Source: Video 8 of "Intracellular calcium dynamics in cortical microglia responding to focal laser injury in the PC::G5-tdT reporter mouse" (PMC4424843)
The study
The authors use two-photon microscopy through a cranial window in isoflurane-anaesthetised adult mice to record calcium in microglia of the superficial cortex, at rest, after a small laser injury, and after peripheral inflammation induced by LPS.

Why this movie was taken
It belongs to the bicuculline experiments. Mice (Aif1-IRES-Cre; PC::G5-tdT) received LPS under the skin 12 h earlier, and bicuculline (250 µM), a GABA-A blocker that shifts neurons toward excitation, was put on the cortex. One green panel is shown between black side borders: GCaMP5G, a calcium indicator that brightens when calcium rises, expressed in Iba1-lineage cells, mostly microglia in these layers. The usual recording is 20 min at 8 s per frame, but the timing and scale of this movie are not stated. Whether and where a laser injury was made in this field is also unsure.

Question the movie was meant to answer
How does the green calcium signal behave over time and across the field under bicuculline, and does anything else in the tissue change?

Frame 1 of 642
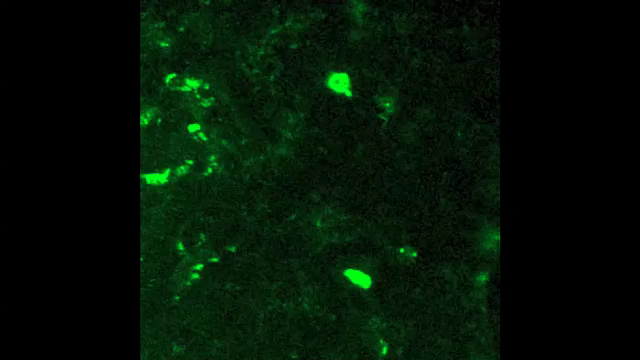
This is the superficial cortex of a living mouse, where microglia tile the tissue and sample their surroundings with fine, motile processes. GCaMP5G in Iba1-lineage cells reports cytosolic calcium, which in microglia can rise through store release downstream of purinergic receptors or by entry from outside. In earlier work with this reporter, about 4% of resting microglia showed a transient in 20 min, and LPS 12 h earlier raised that about eightfold (PMC5713335). Here LPS has had 12 h to prime the cells, and bicuculline removes GABA-A inhibition, so the experiment asks whether hyperactive neurons, perhaps by releasing ATP or glutamate, drive calcium signals in these cells.

Most of the tissue is quiet now: the background is faint, and few fine processes stand out, as expected if GCaMP5G is dim at low calcium. Two compact, saturated bodies sit in darker tissue. They are probably laser burns rather than somata, because ablation leaves a bright autofluorescent spot (PMC6513965) and the laser-injury recordings of this study contain the same kind of body. One has a dimmer centre, which need not be a nucleus. If they are lesions, microglial processes should converge on both. The granular clusters, some in arcs, could be parts of microglia, perivascular macrophages or autofluorescent lysosomal material; steady signal would favour the last.

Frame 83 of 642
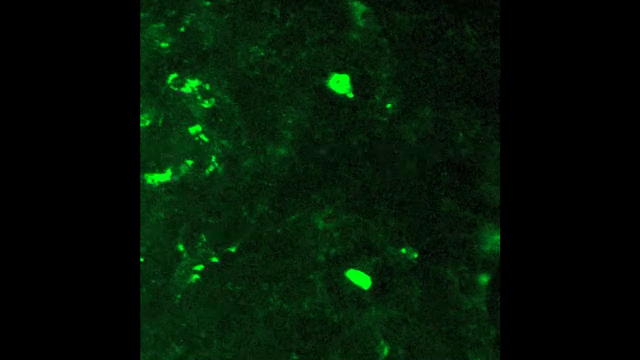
Microglia begin to converge on two laser lesions, for a faint ring of processes forms around each bright body and starts to shrink. The ring's radius falls from about six to five lesion radii around the upper body and from about five and a half to four and a half around the lower one, leaving a dark zone inside. Earlier work shows that ATP from damaged cells draws microglial processes in through P2Y12 receptors; this movie shows the convergence but not the signal. The bodies stay saturated and still, as burns would.

One microglia-like cell also fires a brief calcium transient. Around frame 25, a beaded, branched arbor near the tissue edge beyond the lower lesion lights along its length for a single acquired image and then fades, while nearby structures stay put. No wave crosses the field, so any extra neuronal firing under bicuculline has not yet produced a shared microglial response.

The small cell beside the upper lesion gradually loses its diffuse glow and short process until little more than one punctum remains. It lies in the path of the converging ring, so it may be redirecting processes toward the lesion; falling calcium or a slight focus change could look the same. Most granular clusters keep their arrangement without flickering, which favours autofluorescent lysosomal material.

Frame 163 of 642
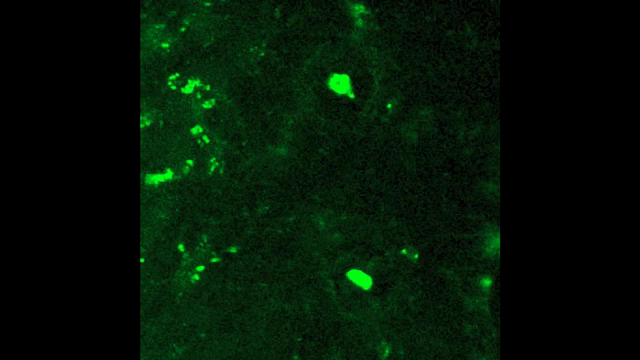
Microglia keep closing in on both lesions, and the rings of fine processes are now plain to see. The ring contracts from about five to three and a half lesion radii around the upper lesion and from about four and a half to three around the lower one. It moves as a beaded front with dark tissue inside it, so many process tips are advancing together. This movement at both sites supports active, damage-directed motility; a focal drift would not shrink two rings toward two separate centres. The injured bodies themselves hardly change.

No bright transient or calcium wave appears, so bicuculline has still produced no shared microglial calcium response, though small events in fine processes could be missed. The processes can therefore advance without a large calcium signal that this indicator detects.

The granular clusters in the arc keep their places, and by the end they look more like separate puncta while the glow between them weakens slightly. Compact, stable bodies coming into sharper focus would do this. Their persistence fits lysosomes or lipofuscin in microglia or perivascular macrophages better than cytosolic calcium signalling, though the movie cannot identify the contents. The puncta left from the small cell beside the upper lesion also persist, with no recovery of its lost glow.

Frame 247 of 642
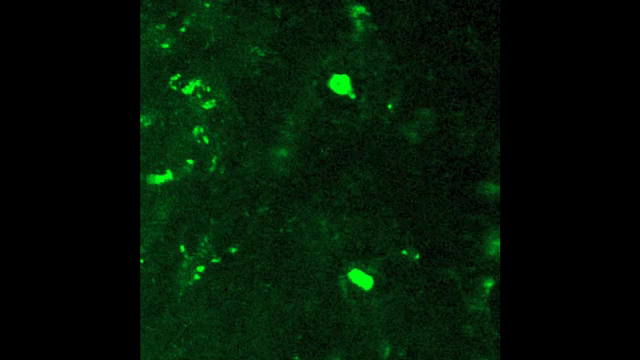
The microglial rings tighten further, to about two and a half lesion radii around each lesion, and the lower one begins to merge with the burn. The faint curved strand that becomes clear beside the lower lesion is part of this front, and the lesion's outline turns blunter as process tips gather on it. Individual tips cannot be followed, but the front as a whole advances inward, as in wound containment, where microglia wall off damage within minutes.

No calcium transient or spreading wave accompanies the advance under bicuculline, so containment still proceeds without a large visible calcium rise. Elsewhere, diffuse patches strengthen slowly beyond the small punctum beside the upper lesion and at the tissue edge, and a cell farther along that edge shows a clearer extension. These could be slow calcium rises.

The granular clusters change differently: one in the arc opens from a filled body into a ring of puncta, and another thins to a short streak. Such gains and losses without rapid rise and decay suggest a small focal drift on top of the directed process movement.

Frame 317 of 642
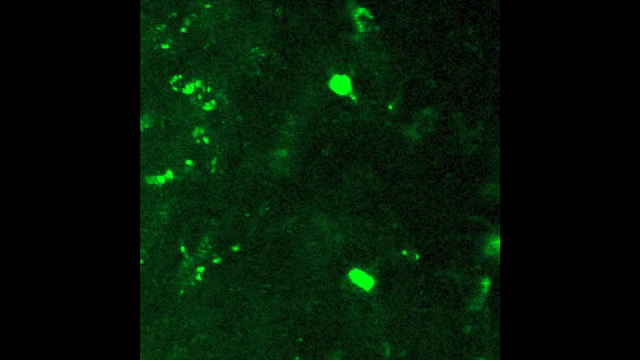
Microglial processes now reach the lesions. The ring around the lower one has merged with the burn early in this stretch and leaves a bright collar on it, and the upper ring shrinks to about two lesion radii, with bright dots close to the damaged core. The lower body's apparent growth therefore probably comes from process tips packed around it. The curved strand beside it is lost as the front joins the lesion, so its disappearance is not a calcium fall. The upper lesion's slightly longer protrusion may be a process in contact with it.

The cells still show no transient or wave under bicuculline. Closing the wound and firing a large calcium signal are thus separable here, within what GCaMP5G can detect.

Other structures change slowly. One diffuse patch at the tissue edge fades early and stays dim while its neighbour holds its glow. The cell beyond the upper lesion gradually opens into a bright rim around a dark centre, which may be cytoplasm around a nucleus or a cell curved around a small vessel. The elongated granular cluster resolves into separate bodies, again fitting compact, stable contents.

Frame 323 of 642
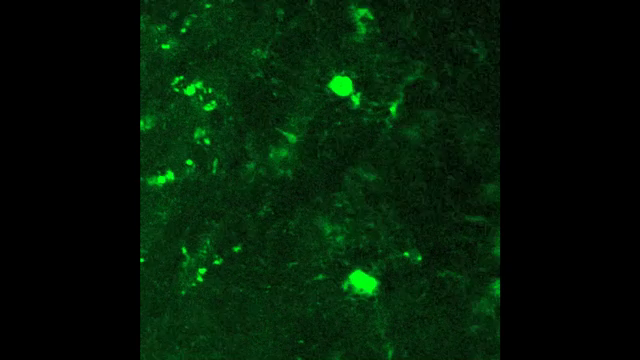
A synchronous calcium response sweeps through the microglial population. In one acquired image a diffuse glow fills the tissue on the side of the lower lesion behind an oblique front, and near the edge beyond that lesion a branched arbor lights along its processes. It is probably the same arbor that flashed near frame 25, and repetition favours calcium. By the next image the glow covers the whole field and mean background is up by about a quarter. The edge arbor is already fading, while the small cell beside the upper lesion shows a long branching process, another process-bearing cell appears nearer the middle, and the tips gathered around the lower lesion light up as a fringe.

The granular clusters barely brighten and stay in place, so a focus or gain change cannot easily explain a field-wide rise with an oblique front. At the usual 8 s per image the field responds within about two images. In other work, LPS with bicuculline gave synchronized microglial calcium transients within 20 s (PMC5713335). The trigger here is probably a seizure-like discharge or spreading depolarization, since topical bicuculline can evoke seizures that end in one (PMC8044138), but neither is recorded.

The two edge cells shift outward by nearly a lesion radius as the wave passes, while central structures move little. Something at that margin, perhaps a vessel, is changing shape.

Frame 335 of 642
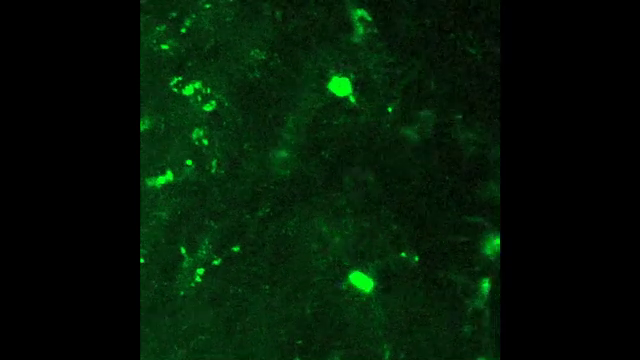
The microglia clear their calcium, and the synchronous response subsides. The field-wide glow has lost about 60% of its rise by the end, roughly 20 s after its peak if images are 8 s apart. The process-bearing cell nearer the middle is lost first. The small cell beside the upper lesion then shrinks toward its persistent punctum, its long process lingering faintly. The patch between the two lesions and the fringe around the lower one go last, leaving that lesion a smooth oval. The process tips at the wound thus took part in the wave and stayed bright longer than some distant arbors, perhaps because ATP from the damage keeps acting on them.

The two edge cells regain their place as the arbors disappear. They had been pushed outward toward the tissue margin and now return inward, so their dimming was displacement rather than an exchange of focus with the arbors. The lesions and granular clusters shift far less and keep their brightness. A rapid rise everywhere followed by decay over several images fits calcium better than the whole tissue leaving and re-entering the optical plane, though small movements add to it. The response is transient, with little sustained elevation in the arbors.

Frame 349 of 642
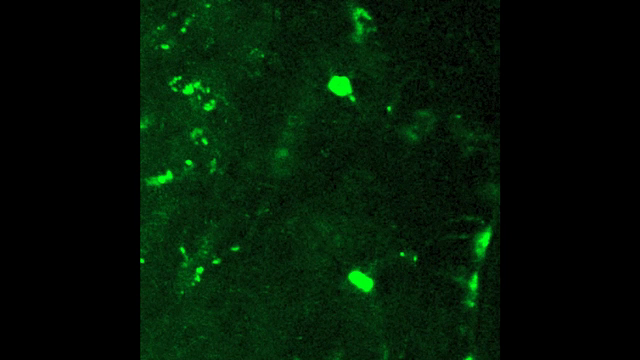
A vessel wall at the tissue edge probably bulges into the field, carrying the cells attached to it. Both edge cells move toward the lower lesion by a little more than one lesion radius, most of it within about four acquired images, while the nearby paired puncta shift only slightly and both lesions stay put. The cells flatten along a continuous thin line as they move, the upper one into a bright wedge. Image texture continues beyond that line, so it is not the border of the recorded image; a wall with perivascular macrophages or microglia pressed against it fits better.

Coming after the outward shift during the calcium wave, this looks like constriction followed by dilation. Cortical arterioles in mice do this during spreading depolarization (PMC6594042), and seizure-driven blood flow could also widen a vessel. No vessel dye was used, so the vessel and its cause remain inferences.

Beside these cells, two fine strands sharpen together and the lower cell shows a short side branch, probably as tissue is pushed into better view. The field-wide glow continues to decay, with no second transient or wave, and the small cell by the upper lesion is again a punctum.

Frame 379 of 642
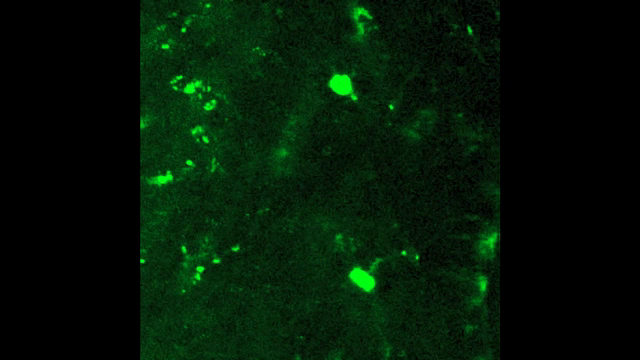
A microglial process in contact with the lower lesion becomes distinct, curving from the damaged core to the nearby paired puncta, which may be parts of the same cell. Only a faint stub at first, it brightens gradually along its whole length and is clearest at the end, with no advancing tip. An existing process gaining calcium or cytoplasm, or coming into focus, is therefore more likely than new growth. A local calcium rise at the wound is plausible, since this process feeds into the saturated lesion where tips have gathered.

The two edge cells hold their displaced position for most of this stretch and then shift back outward, about halfway to where they began, and round up again. The thin line beside them, the fine strands and the lower cell's side branch fade at the same time. A dilated vessel wall beginning to relax would produce this joint return; two cells migrating in step would not.

The field-wide calcium glow has almost returned to its starting level. Granular patches strengthen near the lower lesion and a short rod appears at the far upper margin late on; either focus or local calcium could explain them. Bicuculline evokes no second wave here.

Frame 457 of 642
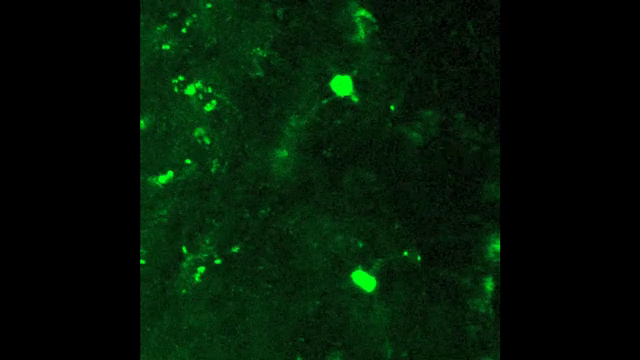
A microglial process in contact with the upper lesion brightens late in this interval, running from the damaged core toward the diffuse patch between the two lesions. It appears along its whole length with no advancing tip, so an existing process gains signal. A small branched arbor by the upper granular puncta brightens slightly at the same time while its neighbours stay steady, which makes scattered local calcium rises plausible; focus remains an alternative for either.

Meanwhile the lower lesion's curved process brightens briefly further, then fades gradually while keeping its path to the paired puncta, so it loses signal rather than retracting. The granular patches beside that lesion dwindle to about one punctum, and the rod at the far upper margin fades early.

The two edge cells slide outward, quickly at first and then hardly at all, and come to rest close to where they stood before the calcium wave. A vessel wall relaxing after a temporary dilation fits this return. The edge movement has therefore run its course without cells migrating. Both lesions stay saturated, and bicuculline evokes no further wave.

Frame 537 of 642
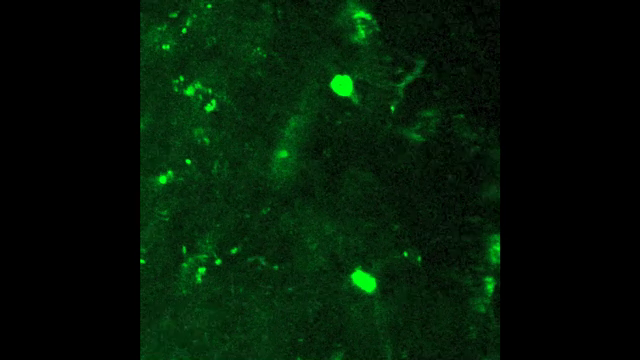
The small cell beside the upper lesion brightens repeatedly along its branching process, the same process that lit during the field-wide wave, so it is the best candidate for repeated calcium rises in one microglia. A wide branching pattern appears about midway, weakens, and is then abruptly brighter along its length at the end, with no advancing tip. The two edge cells keep their place and glow throughout, which favours calcium over movement.

Other processes flicker on their own schedules. The upper lesion's process toward the diffuse patch fades early, returns for two acquired images and is lost again, while the patch itself strengthens slowly, so the two need not belong to one arbor. The small branched arbor by the upper granular puncta dims early on. A short strand near the lower granular group appears only in the last image. Such brief, uncoordinated events fit scattered microglial calcium transients, as expected after LPS, although a small focus change cannot be excluded while the lower lesion's process and the elongated granular cluster also fade.

Both lesions stay saturated. No new wave links the cells under bicuculline.

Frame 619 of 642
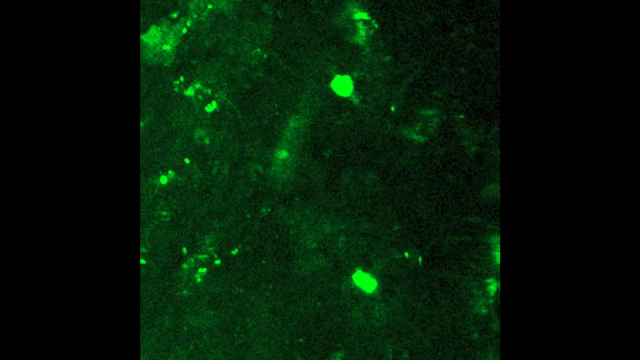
Single microglia-like cells now show some of the movie's clearest isolated calcium transients. The branching process beside the upper lesion fades within one acquired image, flickers back faintly late on, then is lost again, leaving its persistent punctum. Both lesions, the diffuse patch and the edge cells barely change meanwhile, which is the isolated decay expected of calcium. The strand by the lower granular group also disappears, and a small branched cell beside the upper granular puncta lights up for a single image and vanishes while its neighbours stay steady; the same cell had brightened weakly before.

A slower, sustained rise builds in the far upper corner, where the signal roughly doubles as diffuse glow fills in around stable puncta and later extends along the row of clusters. Cytosolic calcium may be climbing in a microglia or macrophage that holds this granular material; local tissue movement or failing cell health remain possible. The events look scattered, unlike the earlier field-wide wave, and without a control they cannot be attributed to bicuculline.

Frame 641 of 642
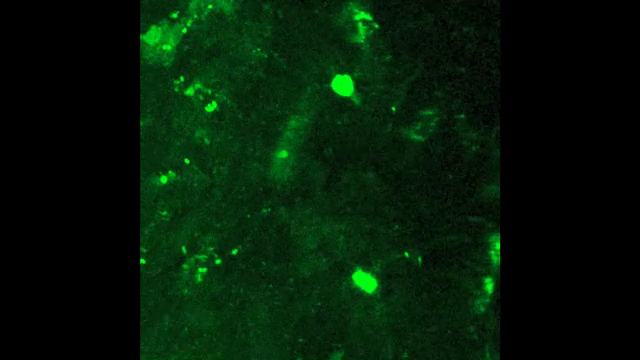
The microglia end the recording mostly quiet, with no new wave under bicuculline. The glow in the far upper corner has reached a plateau and neither decays nor spreads clearly, so if it is calcium, it is a sustained elevation in a microglia or macrophage rather than a brief spike. A rounded body now stands out within it, possibly a soma, although a resting cell that has drifted into focus could look the same.

The small cell beside the upper lesion stays a punctum with only a trace of its process, so its earlier brightening does not clearly recur. The cell beyond it shows a more complete rim around a dark centre. The two edge cells shift slightly inward together late on, which could be a small renewed widening of the presumed vessel beside them, and fits tissue movement better than migration.

Both lesions remain saturated and the granular clusters persist. Overall, microglia have contained two laser lesions, taken part in one synchronous calcium wave and fired scattered local events, but without a baseline the movie cannot show that bicuculline caused them.

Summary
Microglia and related macrophages in LPS-primed cortex express GCaMP5G, which brightens when cytosolic calcium rises. Bicuculline should disinhibit neurons, whose ATP or glutamate could then raise microglial calcium, but neuronal activity was not recorded. The file holds about 150 acquired images, matching the usual 20 min at 8 s per image, though its timing is not stated.

The two saturated bodies are almost certainly laser lesions. From frames 1 to 317 rings of microglial processes contract onto both, from about six lesion radii to two around the upper one, and the lower ring merges with its burn by about 250. Only one arbor near the edge clearly flashes in that time, around frame 25. At 319–325 a synchronous calcium wave crosses the field, lighting arbors and the tips gathered at the lower lesion; most of the rise is gone by 335–350. Cells at the tissue edge shift outward during the wave, then inward by over a lesion radius (335–369), and return by about 403. From about 455 single processes flicker, and a sustained glow rises in the far upper corner (about 545–609) and persists.

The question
Calcium is mostly low, with one brief field-wide episode. Mean background rises by about a quarter within two images behind an oblique front, while the granular clusters do not brighten; this argues against focus or gain. Another recording of this study (Video 6) contains a similar episode in which GCaMP5G doubled in the responding arbors while calcium-independent tdTomato rose far less. LPS with bicuculline is reported to give synchronized microglial transients (PMC5713335). A seizure or spreading depolarization is the likely trigger, since topical bicuculline can evoke both (PMC8044138), but none is recorded. Other events are local: a small branched cell lights for one image at 565, and a process beside the upper lesion repeats between 489 and 539.

The tissue also changes: microglia wall off two lesions, and a probable vessel margin moves out, in and back. Without a pre-drug baseline or vehicle control, nothing can be attributed to bicuculline. Isoflurane itself raises process calcium (PMC7402678).

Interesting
First, containment proceeds for over 300 frames with little visible calcium, yet the gathered tips light up with the wave (compare 317 and 325). Large calcium signals may not be needed for convergence. Confidence that the rings contract is high; small calcium events in thin tips could be missed. Faster imaging with tdTomato, and P2Y12 block, would test this.

Second, the edge cells move outward and then inward just after the wave, flattened on a thin line (351–369). This resembles arteriole constriction then dilation in spreading depolarization (PMC6594042). Confidence in the movement is high, in a vessel moderate. Dextran-filled vessels and a DC electrode would test it.

Third, the corner signal doubles around stable puncta. It could be sustained calcium in a granule-bearing microglia or perivascular macrophage, failing health, or tissue entering focus; confidence that it is calcium is low to moderate. The tdTomato ratio, z-stacks and a cell-death dye would separate these. The steady granules themselves fit lysosomes or lipofuscin, which reporter-negative mice and LAMP1 staining would test.

